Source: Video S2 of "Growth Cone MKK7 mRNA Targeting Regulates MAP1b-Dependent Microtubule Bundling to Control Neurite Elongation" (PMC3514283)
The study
The authors work with N1E-115 cells, a neuroblastoma line that extends neurites when starved of serum and plated on laminin, and with hippocampal neurons. They ask what the kinase MKK7, an upstream activator of the kinase JNK, does while neurites first grow out.

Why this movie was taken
It is part of the basic description of cells in which MKK7 is knocked down with siRNA. Two separate fields are shown side by side: left, labelled Control, cells transfected with control siRNA; right, labelled MKK7, cells transfected with MKK7 siRNA. According to the methods, cells were transfected, serum-starved from 48 h, used at about 72 h, replated on laminin-coated glass, and imaging started 3-4 h after plating. Imaging is phase contrast, with no fluorescent marker. The printed clock is hours:minutes and runs from 00:00 to 15:30; 94 frames, so about 10 min apart (calculated). Scale bar 50 µm.

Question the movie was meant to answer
How do neurites behave over time in control cells and in MKK7 siRNA cells, and do the two differ?

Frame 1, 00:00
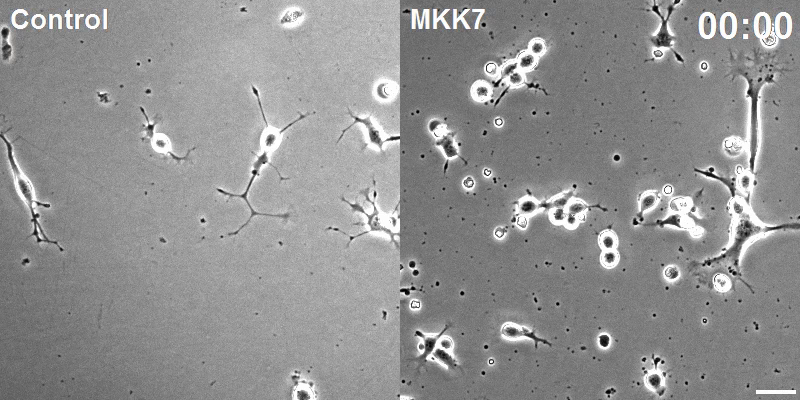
N1E-115 neuroblastoma cells, starved of serum, leave the cell cycle and begin to behave like young neurons. On laminin, their integrins grip the substrate, actin-driven growth cones probe and pull at the neurite tips, and microtubules fill and stiffen the shaft behind. A neurite lengthens when protrusion and microtubule support outlast actomyosin retraction. MKK7 activates JNK, whose known targets elsewhere include microtubule-associated proteins (PMC6953032), so its loss could affect how stably a neurite extends; the movie tests this by following control and knockdown cells for 15.5 h.

Three to four hours after plating, outgrowth is already under way in both fields. Control cells have mostly small somata with thin processes, and one has sent out a neurite of roughly 100 µm that forks near its end. In the MKK7 siRNA field many cells are still round and phase-bright, so weakly spread or perhaps dying, and several others carry only short processes. Yet one large, flattened cell, possibly polyploid, extends thick processes, and a further process well over 100 µm long rises beside it to a broad, fan-like growth cone. Small cells sit at the base of that process, so its owner is unclear, but cells in this field can extend neurites, if these were effectively transfected. The knockdown field is also more crowded and holds more debris, so a single frame cannot separate an MKK7 effect from differences in plating or cell health.

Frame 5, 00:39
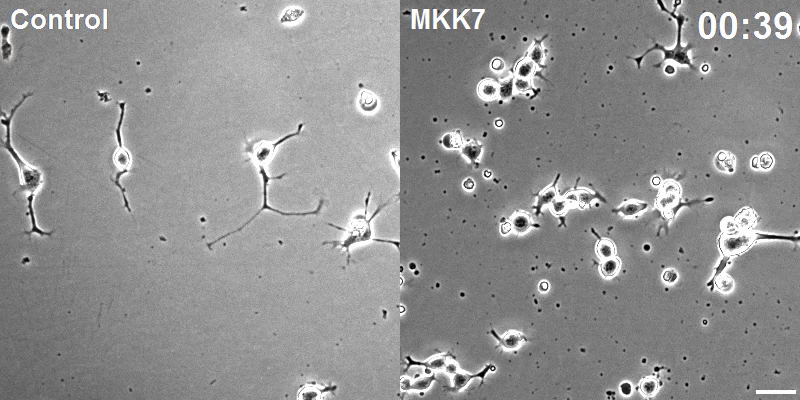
Neurites in both fields are being extended and withdrawn, but the most drastic loss occurs in the knockdown field. There, the broad growth cone shrinks by 00:19, and its process, well over 100 µm long, is gone by 00:29, leaving a lumpy mass at its base beside the large cell. This suggests adhesion failed first and actomyosin tension then reeled in the shaft; detachment is also possible. The large cell then rounds up, its spread edge withdrawn, while keeping a sideways process. Nearby, one of a pair of round cells briefly spreads and rounds again, so some round cells are alive but hold adhesion poorly.

The forked control neurite lengthens, with one branch gaining roughly 50 µm, while the same cell withdraws one of the two processes on its other side by 00:29 and keeps the second. Controls therefore retract too, and one collapse does not establish an MKK7 effect.

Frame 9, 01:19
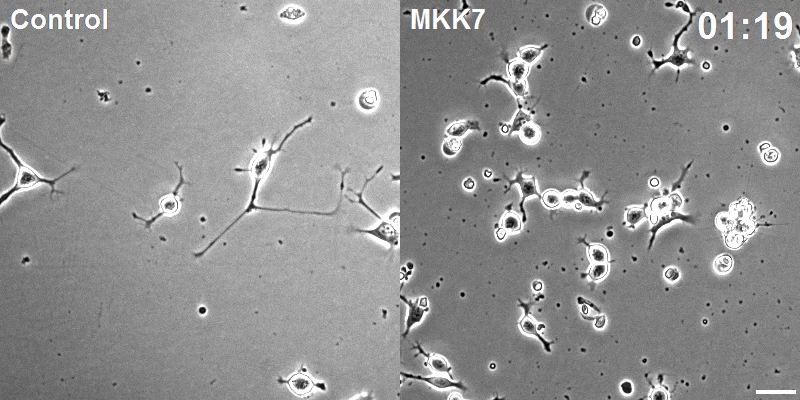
Neurite remodelling continues in both fields, but only one control cell turns it into net length. Its forked neurite keeps one branch nearly constant while the other grows roughly 80 µm (about 2 µm/min) and turns sharply near a neighbour's new process, perhaps on contact or a local cue. The one process left on its opposite side also lengthens, from roughly 60 to 80 µm. Microtubules probably consolidate the shaft behind the advancing growth cone.

Controls can also collapse completely: a bipolar cell withdraws its neurites, travels about 55 µm and is nearly round by 01:09, then within 10 minutes sends out two new processes while moving on some 30 µm. Retraction there looks coupled to migration, and is reversible.

In the knockdown field, the large cell loses its remaining processes by 00:49 and stays a rounded, lumpy cluster, possibly blebbing or dying. Other cells keep protruding, spreading and moving, but most processes are short and soon replaced. Protrusion therefore persists; lasting extension may be what is weaker, although clumping could contribute and one knockdown cell keeps a long process.

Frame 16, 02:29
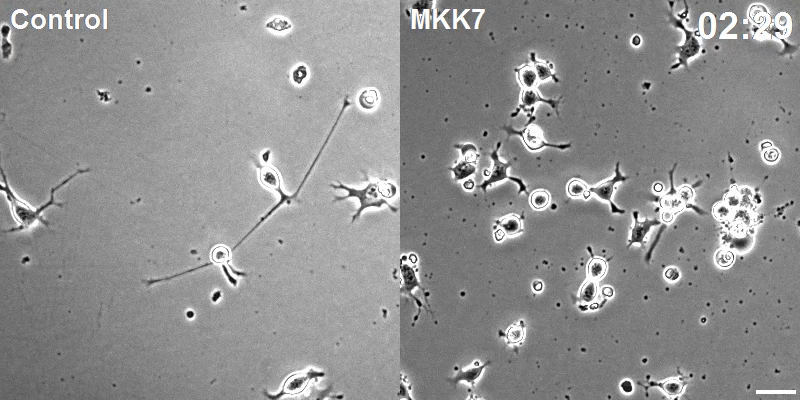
The forked control neurite now behaves as a cable under tension, anchored at its tips. Its bent branch straightens, mostly between 01:59 and 02:09, while the fork shifts toward it, so the bend probably came off a local attachment. The tip moves about 80 µm onward, but the branch ends no longer than it was. The opposite branch roughly doubles to 200 µm, if its far part is not a process of the small cell that moved onto it and rounded. The same cell reduces its process on the other side of the soma to a stub, so growth is concentrated in one neurite.

In the knockdown field, one small bipolar cell rounds, respreads and rounds again within about 20-30 min cycles, while a flat cell carrying a bright round one has two processes by 02:29. Protrusion machinery therefore works, and what looks weak is persistence. At 02:29 the collapsed cluster begins to swell a smooth sphere about 20 µm wide, probably a large membrane bleb on a damaged cell. One control neighbour also collapses its long processes into short ones, so the contrast rests largely on one cell.

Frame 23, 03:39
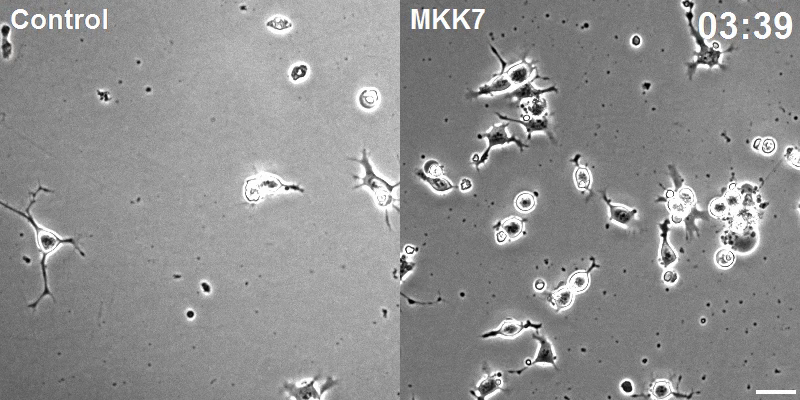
The control cell with the longest neurite loses its whole arbor between 02:39 and 02:49, the fastest change so far. A lumpy, rounded mass now sits at the tip of its opposite branch, and is most simply its own soma, hauled about 190 µm, because the neighbouring cell that was riding on the branch appears to keep its foot-like process in nearly the same place. If the two cells are swapped, each was still displaced by about 90-100 µm. The likely cause is failed adhesion at the far tip, with stored tension and actomyosin reeling the rest in; breakage is possible. The two cells meet by 02:59, then move as a pair with only short processes. So the control exemplar was transient. The multipolar control cell at the edge, in contrast, keeps branched processes while moving and grows a new one to about 75 µm.

Knockdown cells still protrude and remodel: one bipolar cell elongates by 02:59, is compact by 03:19 and is respreading by 03:39. The flat cell carrying the round one keeps its two processes for most of the hour. Sudden collapse thus does not distinguish the fields; sustained, branched outgrowth might.

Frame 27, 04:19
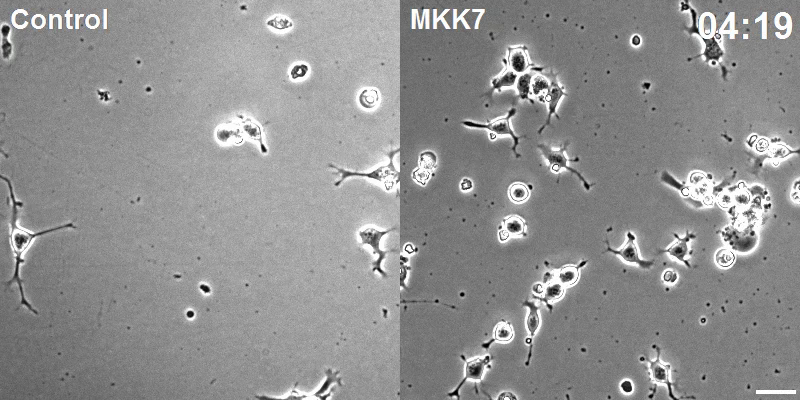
The multipolar control cell remodels its neurites one at a time without losing the arbor. Its lower neurite shrinks to about half within 10 minutes, then regrows to roughly 90 µm by 04:19, while the sideways neurite lengthens and the upper one loses a side branch. The soma is shifted about 30 µm toward the upper neurite's side, so tension probably redistributes among several anchored tips, which may protect the cell from total collapse. The control pair still migrates, about 70 µm, with only brief processes.

Knockdown cells are also spreading: several become star-shaped, and one compact bipolar cell flattens and keeps a neurite of about 45 µm for some 20-30 minutes. This weakens my suggestion that persistence is poor, although lengths stay modest. Two other cells approach by 03:59, are compact at 04:09 and respread by 04:19, possibly contact repulsion or ordinary cycling. The flat cell carrying round cells keeps one broad process while withdrawing its opposite fingers, and its load reaches the large cluster, which adds to clumping.

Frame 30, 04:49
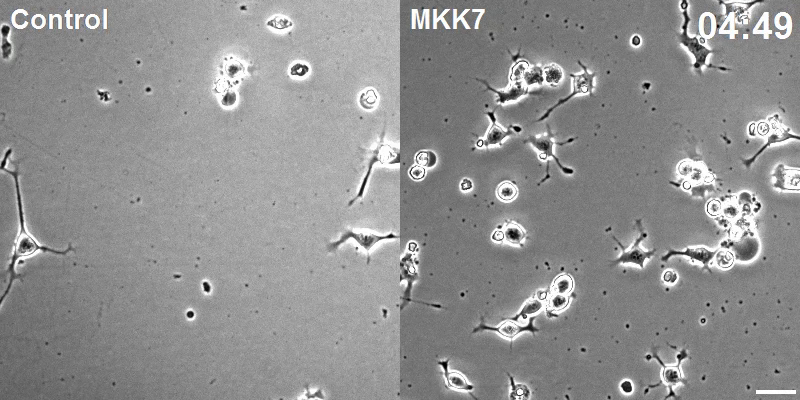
Cells in both fields keep trading one process for another, but knockdown cells now also make longer neurites, partly by migrating. At the upper clump, one cell crawls off about 40 µm while its trailing tip shifts much less, leaving a process of roughly 70 µm by 04:49. That length is probably drawn out between the moving soma and an adherent tip, rather than grown at the cone alone. A near-round cell becomes bipolar, while a neighbouring spindle cell compacts by 04:29.

The flat knockdown cell withdraws its broad process to a stub, and its load separates from the large cluster by 04:39, so the contact I linked to clumping was temporary.

The multipolar control cell keeps its arbor: the sideways neurite shortens, then partly recovers, the upper one straightens, consistent with tension, and the lower one swings round. The control pair moves about 65 µm after dropping its process, and one of its cells now carries a smooth round bleb about 15 µm wide, like the larger one on the knockdown cluster. Such swelling is therefore not specific to the knockdown. Lasting arbor retention still separates the fields, but mainly through this one multipolar cell.

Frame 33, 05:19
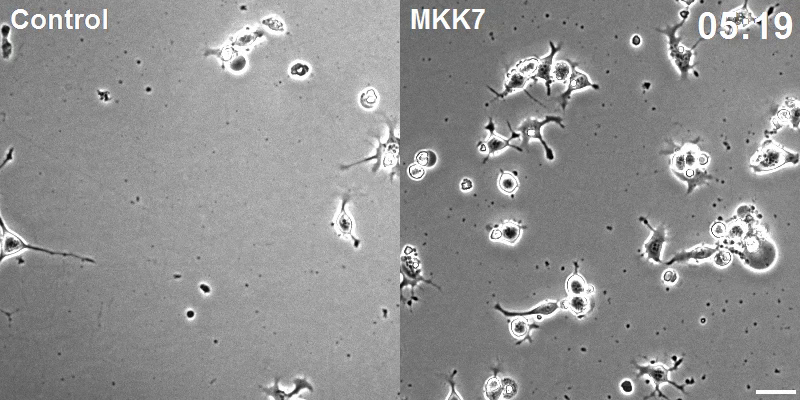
The multipolar control cell again concentrates growth in one neurite. Its sideways neurite goes from about 60 to 100 µm as the tip advances roughly 25 µm, mostly early, and the soma moves away by nearly as much, mainly late. The upper tip stays anchored, but much of the arbor is now beyond the field edge, so its retention can no longer be judged. The bipolar control cell reorients by about 90°, dropping a side process after 05:09.

Knockdown cells extend just as quickly: one beside the bright pair makes a process of about 50 µm by 04:59 and keeps it, while its neighbour rounds by 05:09 and begins respreading. The drawn-out neurite at the upper clump shortens step by step to about half its length, a blunt spur by 05:19, so its tip slipped gradually rather than letting go at once. Yet a multipolar knockdown cell at the bottom keeps several branched processes throughout, which weakens my claim that arbor retention separates the fields.

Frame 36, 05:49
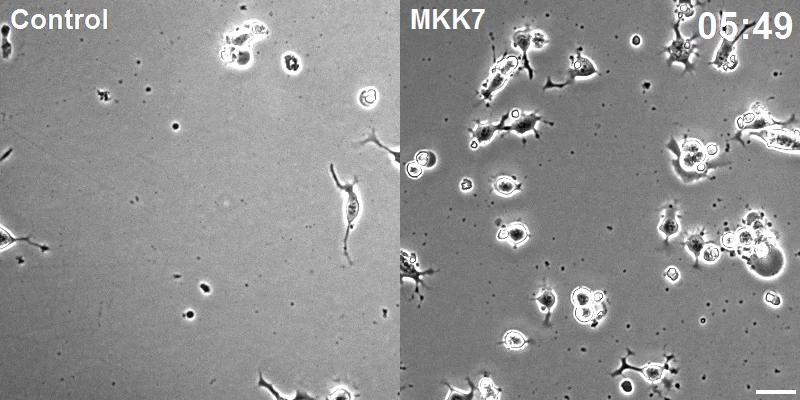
Both fields are still turning neurites over, but the cells differ in what replaces a lost process. The bipolar control cell remodels one end and then extends both: its upper process broadens and splits by 05:39, then resolves into a single dominant neurite as the lower one lengthens, roughly doubling its span to about 125 µm. Probably one branch of the cone won microtubule support while the other withdrew. The edge control cell does the opposite, reeling its 100 µm neurite in stepwise to about half.

In the knockdown field, the spindle cell leaves the large cluster's side, shortens by 05:39 and is a compact cell with short spikes all round by 05:49. Actin protrusion therefore continues after elongated polarity is lost. Its neighbour repolarises at least twice; their earlier contact may have contributed. The process beside the bright pair is gone by 05:29, so its persistence was brief. Yet a knockdown cell at the far edge becomes bipolar, spanning about 70 µm, and the bottom cell keeps a branched neurite, so outgrowth is not blocked.

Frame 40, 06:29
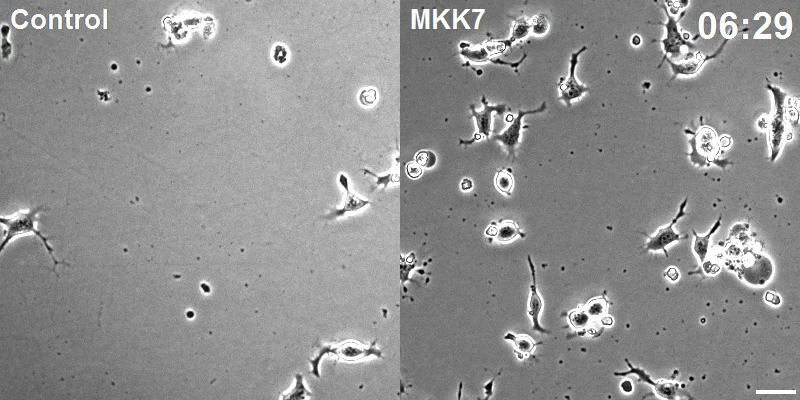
Knockdown cells now polarise in numbers, so cells without lasting processes can still break symmetry. The two spiky neighbours beside the large cluster both elongate by 05:59. One first builds a branched lower process, then by 06:19 a competing upper one, and by 06:29 keeps mainly the upper, about 50 µm long. Probably adhesion and microtubule support shifted between competing ends; the compact, spiky state I read as lost polarity was brief. Lower down, another cell becomes a spindle spanning about 95 µm, and a cell near the top drops its sideways process for one it keeps and lengthens for 30 minutes.

The bipolar control cell loses its lower neurite by 06:09 and shortens the upper to a stub-like process by 06:29. The edge control cell moves into view, with several processes and a regrown neurite of roughly 70 µm, so its arbor did survive. Knockdown outgrowth rivals control here, which further weakens arbor retention or length as a clear separator of the fields.

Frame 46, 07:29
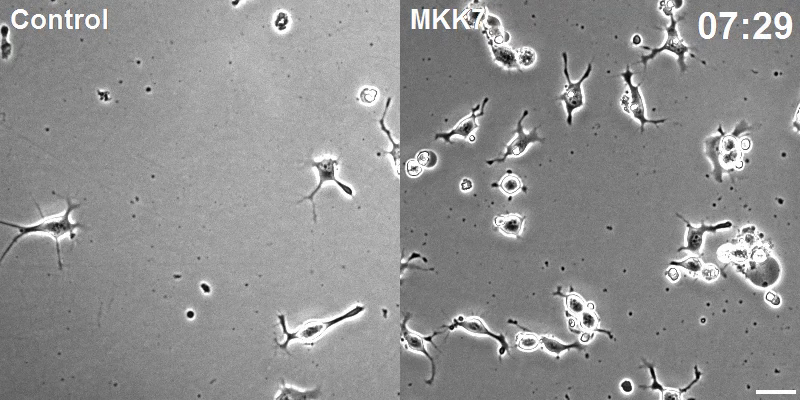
Cells in both fields now show the same cycle of collapse followed by renewed polarity. Below the control bipolar cell, a cell drops its opposite processes by 06:39, becomes compact and spiky, then selects one neurite that reaches roughly 60 µm by 07:29. The lower knockdown spindle likewise collapses by 06:39 and regains processes within the hour, though beside another cell. Symmetry breaking after retraction is therefore not visibly impaired.

The left-edge control cell moves about 45 µm until its soma lies beside the nearly fixed tip of its lower neurite, so that neurite shortens while trailing processes stretch out: probably traction on anchored tips rather than shaft disassembly alone.

A knockdown cell beside the large cluster broadens its growth cone into a fan by 06:49, then turns the process toward the cluster, appearing to touch it by 07:19 before partly withdrawing. Actin-rich cones thus still form. Another leaves the top clump and becomes bipolar, spanning about 80 µm. The fields still differ more in crowding than in outgrowth.

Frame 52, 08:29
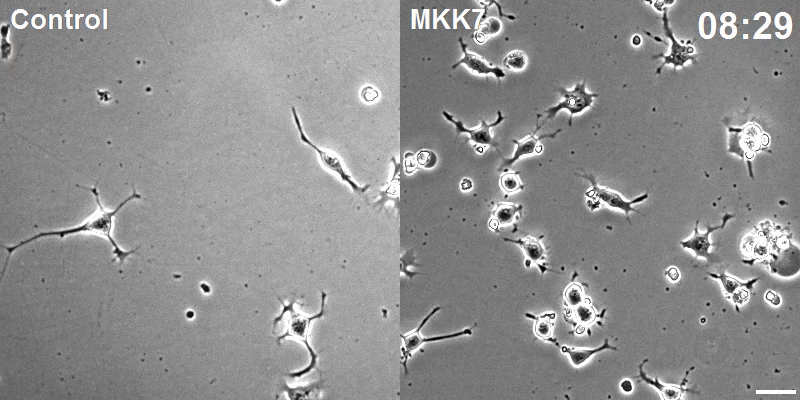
Cells in both fields now couple neurite shape closely to migration, and the clearest example is a control. The left-edge cell reverses direction, and its soma travels about 55 µm away from a fork whose two branches run out of the field; the fork itself shifts by nearly 30 µm. The shaft between soma and fork is thereby drawn out from about 45 to 120 µm, while new processes branch at the front, probably supplying traction.

Two knockdown cells move similarly but lose their tails. The lower one compacts by 07:49 and covers about 120 µm over the hour, stretching a process of about 75 µm behind it by 08:19 that is gone by 08:29. The debris-laden cell higher up also drops its trailing process in those 10 minutes. Weaker tip adhesion or shaft support could explain this, but three cells cannot attribute it to MKK7.

Collapse is equally abrupt in controls: the lower cell loses its long neurite by 07:39, then becomes multipolar. The other bipolar control roughly doubles its upper neurite after 08:09, mostly by tip advance. An edge knockdown cell meanwhile keeps one neurite of about 55-80 µm for the whole hour, bending and re-forming its tip, so persistence of this length is possible without full MKK7.

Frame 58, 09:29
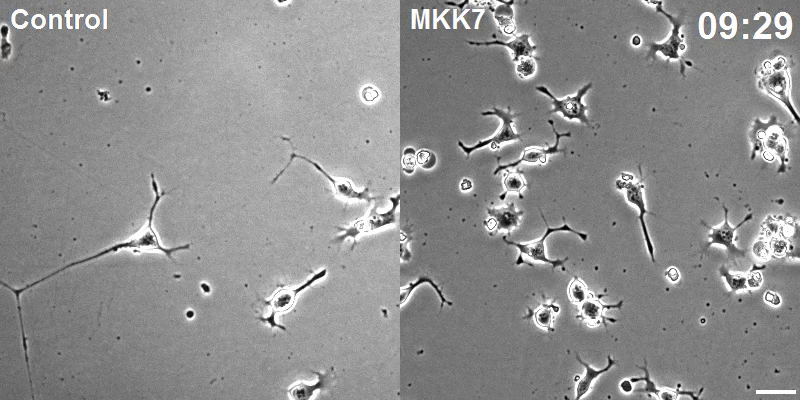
Two control cells now convert soma migration and tip anchorage into long, thin, branched neurites, renewing a difference between the fields. The left-edge cell crawls away about 60 µm, mostly by 09:09, and its shaft reaches roughly 170 µm from soma to fork. The fork shifts about 50 µm while a further branch of at least 130 µm comes into view, so the fork behaves as a junction balanced between pulling branches rather than as an anchor. The upper control cell loses its long neurite by 08:39, then builds a forked one from the same side within about 40 minutes, perhaps because microtubules bundle in it quickly.

Knockdown cells also rebuild. The debris-laden cell's leading process branches, then resolves by 09:29 into one pointed neurite of about 65 µm. A lower cell becomes bipolar, spanning over 100 µm, then multipolar; its star-shaped neighbour becomes a spindle and then spiky again. Polarity still forms, but extreme length now appears only in controls, chiefly in one cell.

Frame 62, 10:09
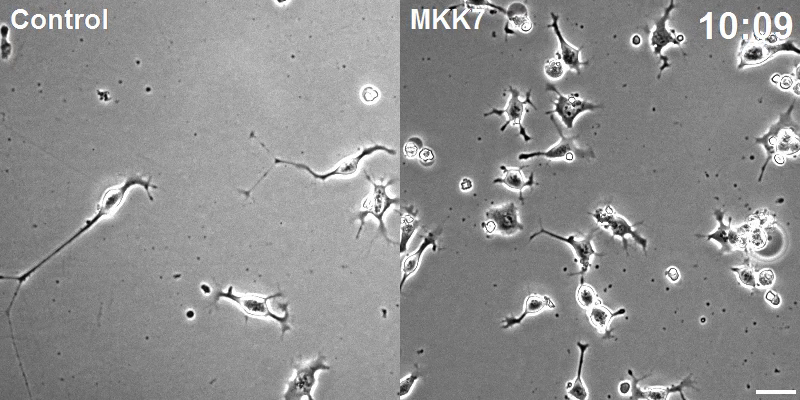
Two control cells keep their long forked neurites while remodelling the rest of their outline. In the upper one, both branch tips advance about 40 µm and the fork follows by roughly 20 µm, so growth-cone traction probably pulls the shaft forward while the opposite side extends a new process. The left-edge cell loses its lower side process after 09:49; its soma then moves back toward the fork and the shaft straightens, as expected when an opposing anchor lets go. Controls still collapse too: the lower cell drops its neurite by 09:39, turns compact and spiky, then re-elongates on a new axis.

In the knockdown field, the debris-laden cell's single neurite proves transient: side processes compete with it, and only one short, broad process remains by 10:09. A neighbour moves about 55 µm and forms a process of similar length, so outgrowth persists. The collapsed cluster moves back from the field edge with its smooth sphere, which has been there since 02:29 and is now paler and about 40 µm wide. Continued swelling fits a damaged or dying cell, but a control cell carried a similar, smaller bleb, so it cannot be read as an MKK7 effect.

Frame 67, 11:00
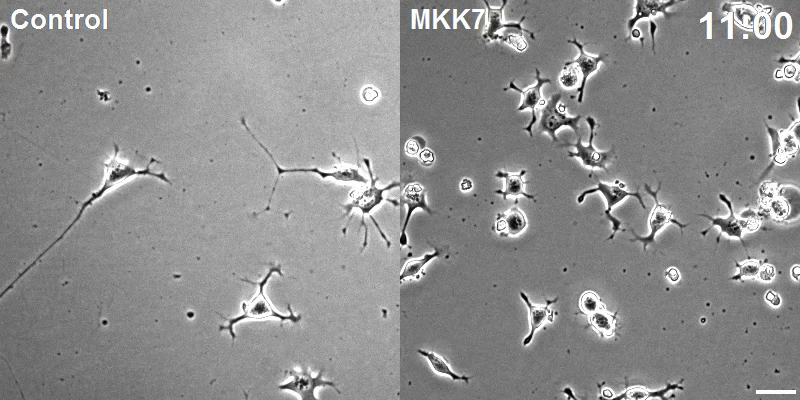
Control cells again keep long neurites by pulling in opposite directions at their two ends. The left-edge soma spreads, forms several front processes and moves about 40 µm away, while the fork leaves the field by 10:40, so a third branch or its anchor outside the field probably pulls it. The visible shaft reaches at least 215 µm from roughly 150 µm, presumably needing added microtubule and membrane material. The upper control cell lengthens one branch by about 30 µm, but its opposite process, near 65 µm at 10:40, is gone when the soma meets its neighbour at 10:50. The lower cell collapses at 10:29, then becomes tripolar.

Two knockdown cells touch by 10:19 and part by 10:40. One rounds and respreads; the other's beaded lower neurite reaches about 75 µm by 10:50, then shortens and kinks, as if tip adhesion slipped. The knockdown cells here branch and repolarise readily, so extreme length remains the difference, still resting mainly on one control cell.

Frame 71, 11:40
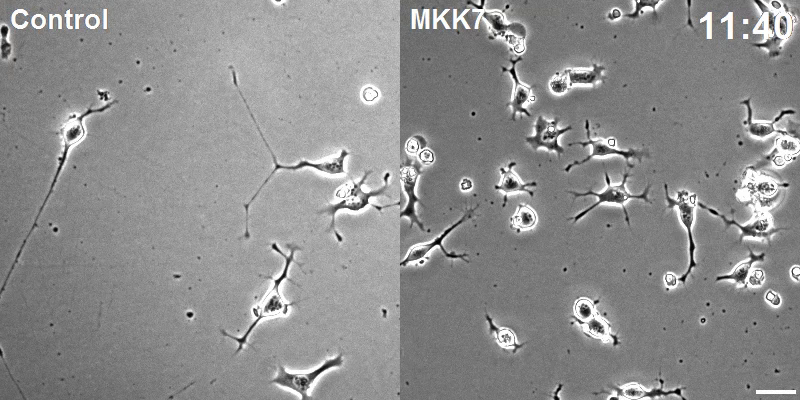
Control neurites now lengthen strongly by growth at their tips. In the upper control cell, the fork stays almost fixed while both branches extend, the upper by about 50 µm and the lower by about 35 µm, so advancing growth cones, probably followed by microtubules, are adding length rather than soma towing. One path from soma to tip reaches roughly 200 µm, so extreme length no longer rests mainly on one control cell. The left-edge cell moves about 70 µm, trims its front to one process and straightens its long shaft, consistent with tension on an anchor outside the field. The lower cell turns from tripolar to bipolar by 11:40.

Knockdown cells still polarise: one builds a lower neurite of about 65 µm while its upper process shrinks, and a neighbour's beaded process appears to touch its soma by 11:40. Others stay multipolar with short processes, and one bipolar cell compacts within 10 minutes. From 11:20 a thin neurite also grows in across the field edge, from a knockdown cell whose soma is out of view. Initiation therefore looks intact, while sustained lengthening may differ.

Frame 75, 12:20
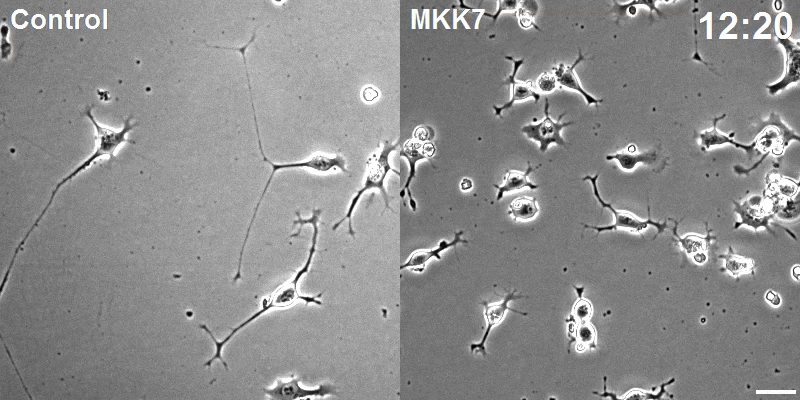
Control cells now sustain growth at several neurite tips at once. In the upper cell, the fork and soma barely move while the lower branch extends steadily by about 55 µm, so tip growth, presumably backed by microtubules, adds the length. Its upper tip splits by 12:00 and sends out a side branch. The lower control cell extends at both ends, keeping splayed growth cones, and its span rises from roughly 135 to 225 µm. The left-edge soma moves about 40 µm and spreads, while keeping its long shaft.

The knockdown cell with the 65 µm neurite does the reverse. Its tip drags an attached bright particle about 40 µm inward between 11:50 and 12:00, consistent with tip detachment and actomyosin retraction, and it is compact by 12:20. Its neighbour's beaded process had already withdrawn by 11:50. Yet a multipolar knockdown cell moves while keeping a neurite of about 50 µm. The thin neurite entering from outside the field also grows steadily at its tip, its visible part going from about 30 to 70 µm (about 1 µm/min) and becoming beaded. Three control cells now show sustained lengthening against this one knockdown neurite, and crowding and debris remain confounders.

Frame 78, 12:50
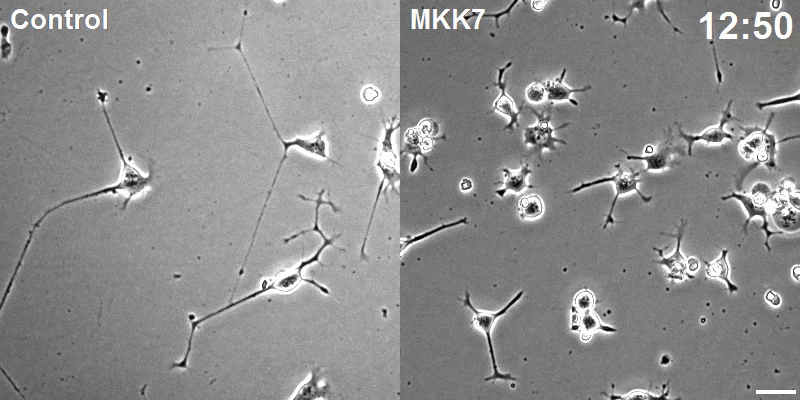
Control cells now lengthen neurites both by tip growth and by towing. The left-edge soma moves about 60 µm while its upper process stays at one debris particle, perhaps snagged there, and is drawn out to roughly 90 µm by 12:50. Its long shaft bends sharply, suggesting adhesion partway along. The lower cell's span rises from about 230 to 280 µm as one end branches and the other advances. In the upper cell, the soma and fork close to about half their spacing, so contraction or forward soma movement shortens the shared trunk while both long branches survive.

Knockdown cells also make sustained length: one becomes tripolar, its lower neurite growing from roughly 45 to 75 µm, mostly by 12:40 and with little soma movement. A multipolar cell migrates about 50 µm and reorganises, keeping a process of some 65 µm, while an edge cell leaves a process of at least 85 µm behind its departing soma. The beaded neurite from outside the field advances at its tip to at least 100 µm. Knockdown therefore does not prevent tip growth or short-term persistence; the remaining contrast is extreme overall span, and the beaded neurite's full length is unknown.

